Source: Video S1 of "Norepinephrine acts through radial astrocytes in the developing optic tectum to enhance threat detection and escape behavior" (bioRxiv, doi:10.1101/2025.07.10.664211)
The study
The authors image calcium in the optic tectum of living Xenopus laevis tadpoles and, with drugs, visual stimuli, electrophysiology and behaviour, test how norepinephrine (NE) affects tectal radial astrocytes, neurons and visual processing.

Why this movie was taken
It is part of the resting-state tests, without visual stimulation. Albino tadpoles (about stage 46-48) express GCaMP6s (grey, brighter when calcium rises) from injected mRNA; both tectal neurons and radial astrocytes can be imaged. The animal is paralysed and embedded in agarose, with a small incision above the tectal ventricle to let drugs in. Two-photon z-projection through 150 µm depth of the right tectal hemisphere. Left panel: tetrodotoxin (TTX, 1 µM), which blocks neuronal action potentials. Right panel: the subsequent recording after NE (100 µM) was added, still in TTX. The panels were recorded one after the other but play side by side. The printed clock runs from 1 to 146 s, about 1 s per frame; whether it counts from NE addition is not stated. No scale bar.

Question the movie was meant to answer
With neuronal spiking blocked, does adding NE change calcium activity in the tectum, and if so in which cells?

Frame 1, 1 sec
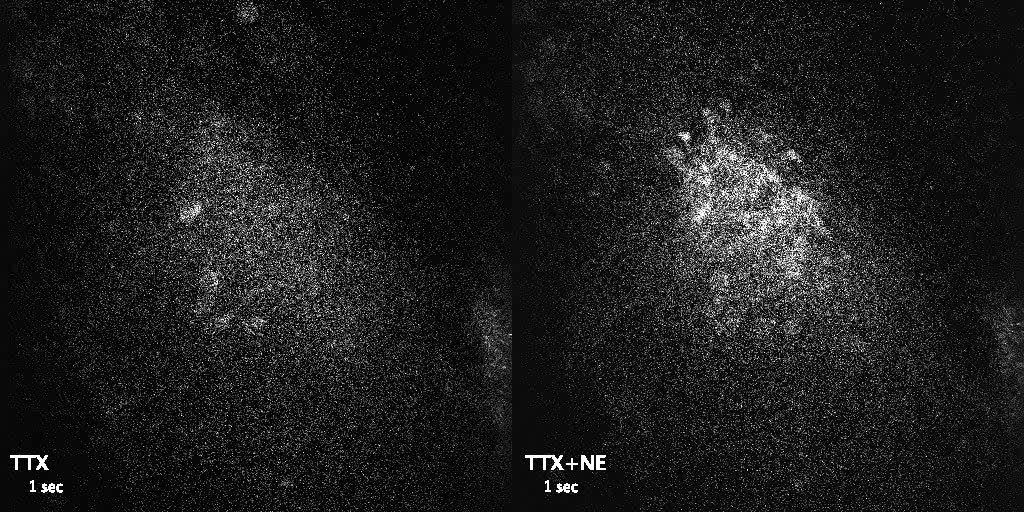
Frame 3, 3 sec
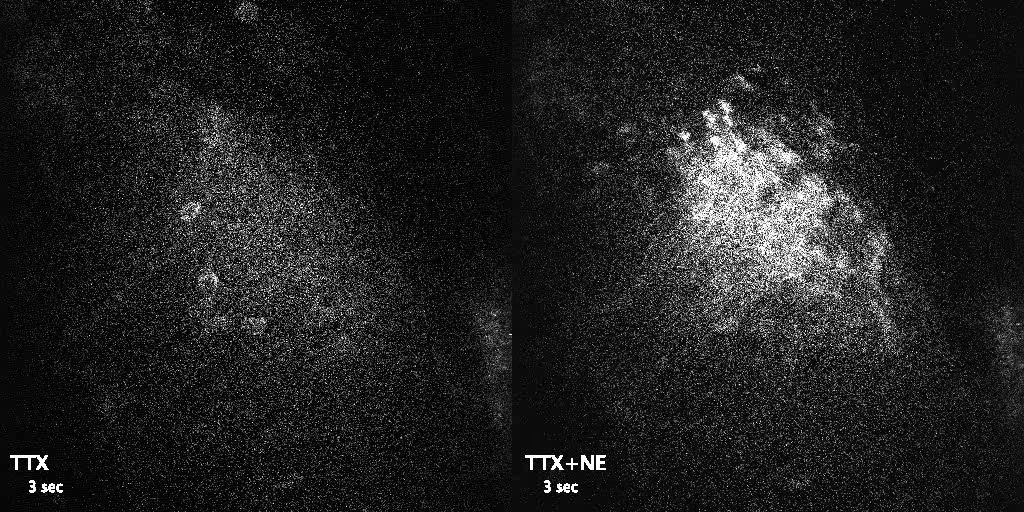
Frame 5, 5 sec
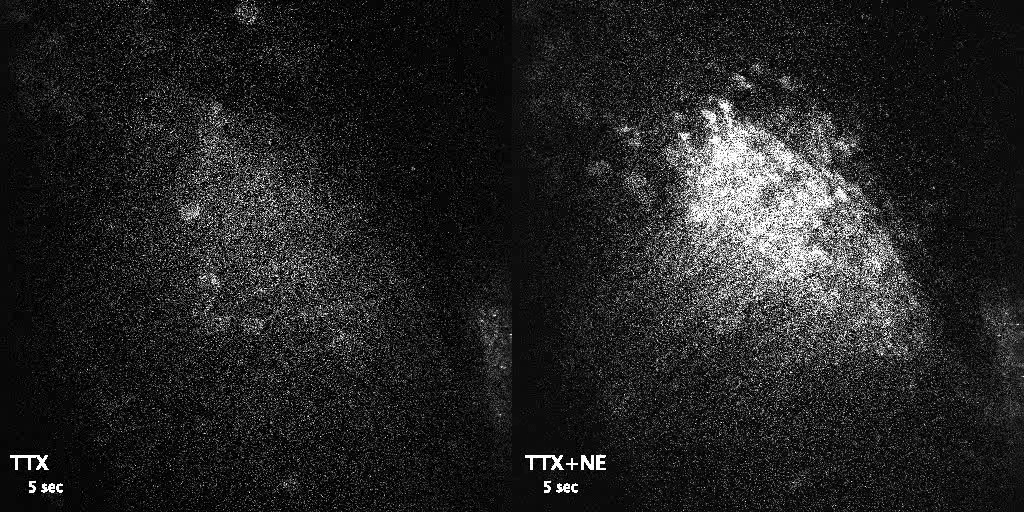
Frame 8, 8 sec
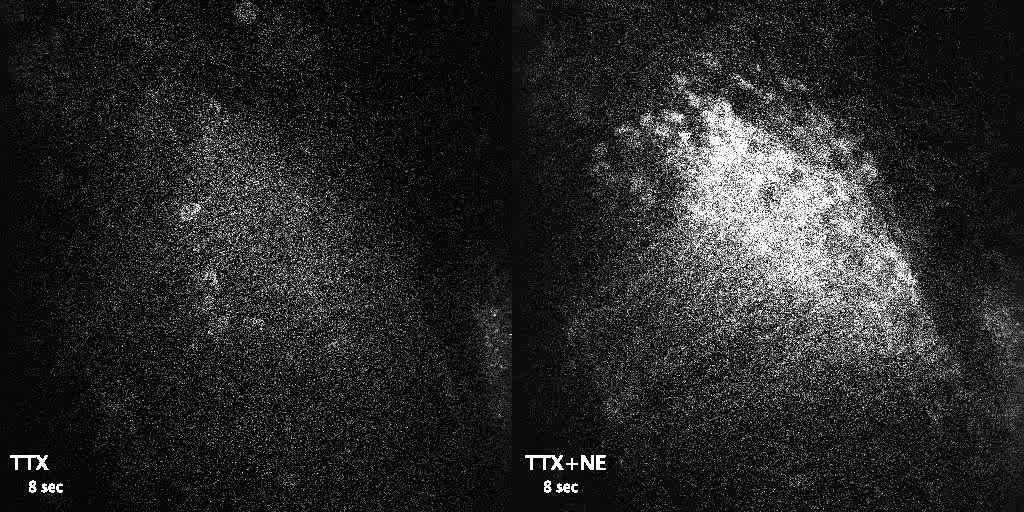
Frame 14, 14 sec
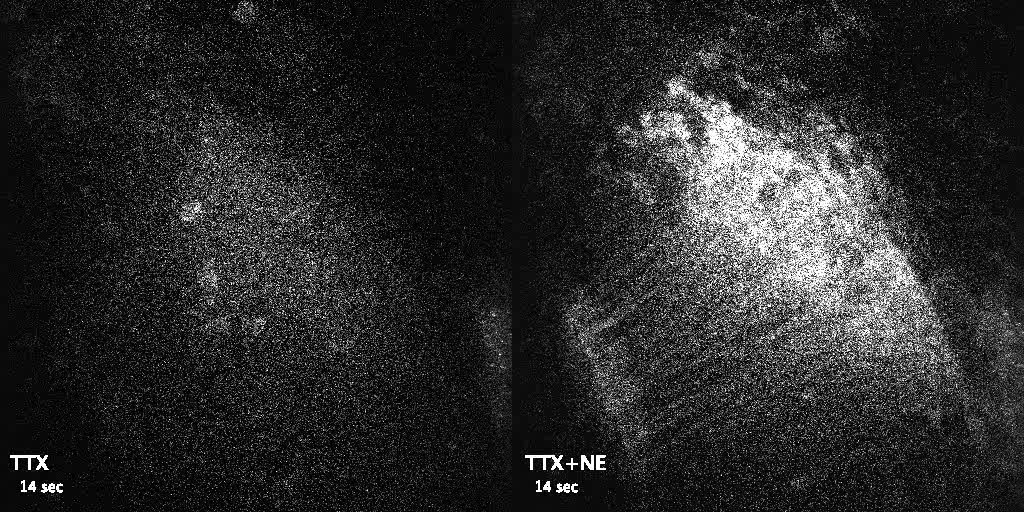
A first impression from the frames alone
Calcium rises in distal processes first and reaches ventricular radial astrocyte somata seconds later. Seen: neuropil is already active at 1 s and peaks near 10 s. Radial streaks then sharpen, and the ventricular band reaches half height only near 12 s and is still filling at 21 s. NE was given through an incision above the ventricle, so simple diffusion from there would be expected to favour the somata first. Process-to-soma integration is known in mouse hippocampal astrocytes [PMC11089000]. Inference: receptors or thresholds may favour distal processes, with calcium or IP3 spreading inward along individual cells. Independent slow somatic kinetics would also give this order.

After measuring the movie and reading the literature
Glial calcium reaches tadpole cell bodies seconds later
In one tadpole given norepinephrine, calcium rose first in the middle, branched zone of the radial glia, then a few seconds later at the end-feet on the brain surface and last in the cell bodies beside the ventricle.

What the movie cannot show comes first. No single cell is resolved, the start of the neuropil response was missed, 150 µm of depth is collapsed, and there is one animal. Travel of calcium inside a cell is therefore untested, and the one discriminating measurement available, delay across cells, went against a purely within-cell account.

The order the first reader saw is real. The neuropil is bright from frame 1 and peaks near frame 8; the band of cell bodies along the ventricle reaches half height near frame 13. In 14 of 14 strips along the stalks the band lags the stalk zone nearer the neuropil, by a median of 8.7 frames. Following only the sharp stalk pattern gives the same inward order. Drift is negligible, and neither band nor inner stalks are clipped.

It is not 'distal first'. The endfeet at the brain surface, the farthest part of the cell, lag the neuropil in 13 of 14 strips. Activity begins mid-process and appears later at both ends. A strict stepwise order towards the soma holds in only 10 of 14.

The response also spreads sideways. At the same distance along the stalks, strips farther along the tectum start later in 9 of 9 distance bins, 8 of them nominally significant. One radial cell cannot produce that. Arrival of norepinephrine through the tissue, or signalling between glia, could; the movie does not separate them. Imaging in the study followed a 60 s diffusion wait, so the expectation that cell bodies should lead is weak.

Evidence against this reading: the front is uneven. At 150-200 px from its focus the ventricular side is later than one sideways direction but not clearly later than the other, and distance alone leaves the band late in 18 of 18 bins. Yet that extra lag vanishes, to a median of 0.3 frames, if delay may curve along the stalk, so I do not claim a separate somatic step. Band timing follows its own strip's stalks only weakly once the regional trend is removed.

The other usable movie, Video S2, does not repeat it: processes and endfeet respond, the ventricular layer in that plane does not, and a few endfeet precede the neuropil.

The preprint reports no compartment timing. Figure S4 shows that carbenoxolone leaves norepinephrine recruitment of glia intact, without spatial timing. Process-before-soma order under noradrenergic control is known in mouse astrocytes. What is left as new is the same order in tadpole radial glia, in one animal, mechanism open.

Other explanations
1. Calcium/IP3 travelling inward within single cells (about 15%). For: graded onset in the streak-only signal; strip by strip the band follows its own stalks (Spearman 0.53-0.71). Against: that falls to 0.31-0.46 (p 0.03-0.16) once the regional trend is removed; endfeet lag in 13/14; the sideways delay; strict stepwise order only 10/14. Lag analysis of later events found no peak (all |r| about 0.1 or less), but was not validated on a known case, so it is uninformative.

2. Independent slow or insensitive somata, no travel (about 15%). For: band late beyond the distance-only model in 18/18 bins; late peak and persistence (68 at f60 while neuropil fell from 196 to 104); no somatic response in Video S2. Against: graded delay along the stalks; the extra step vanishes with a curved fit.

3. Depth or projection effect (about 10%): 150 µm are collapsed, so neuropil and somata may belong to different cells, and a maximum projection would hide weak early signal. For: projection type and plane order not stated. Against: continuous streaks; order 14/14 also at 75% of peak.

4. Drift, clipping, repeated frames: rejected.

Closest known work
NEAREST: PMC11089000 (passages opened): mouse hippocampal astrocytes, calcium moves from distal processes to soma over seconds, reproduced by locus coeruleus activation, reduced by alpha-1 block. Same: process before soma, seconds, noradrenergic. Differs: single-cell delay maps checked in 3D, endogenous release, star-shaped cells. Left as new here: only the order in amphibian radial astrocytes in TTX, with both ends lagging the middle, in one animal.
PMC10278990 (opened): mouse cortex, distal-to-soma during locomotion.
PMC11649242 (opened): mouse cortex, centripetal, then outward after the soma is activated.
PMC8806189 (opened): mouse Müller glia, stalks and lateral processes are separate calcium compartments differing in timing; retinal waves, not NE.
PMC8706707 (opened): zebrafish cerebellar radial-glia waves crossing cells, maximal 40-60 µm/s, reduced by heptanol; spontaneous, no NE.
PMC12265949 (opened): zebrafish NE-astroglia-ATP; no soma/process order in the passages found.
PMC11720743 (abstract only): VTA astrocytes respond to NE at soma and processes.

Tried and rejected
Endfoot-to-soma travel: endfeet lag in 13/14 strips. An extra somatic step beyond the front, which I first believed: depends on the fitted shape and vanishes with a curved fit. Haze from the bright neuropil as sole cause: rejected by the streak-only signal. Drift, repeated frames, clipping. Lag analysis of later events: nothing found, not validated. A two-fold compressed clock in Video S2: comparison with Figure 1F fits about 1 s per frame better, not decisively.

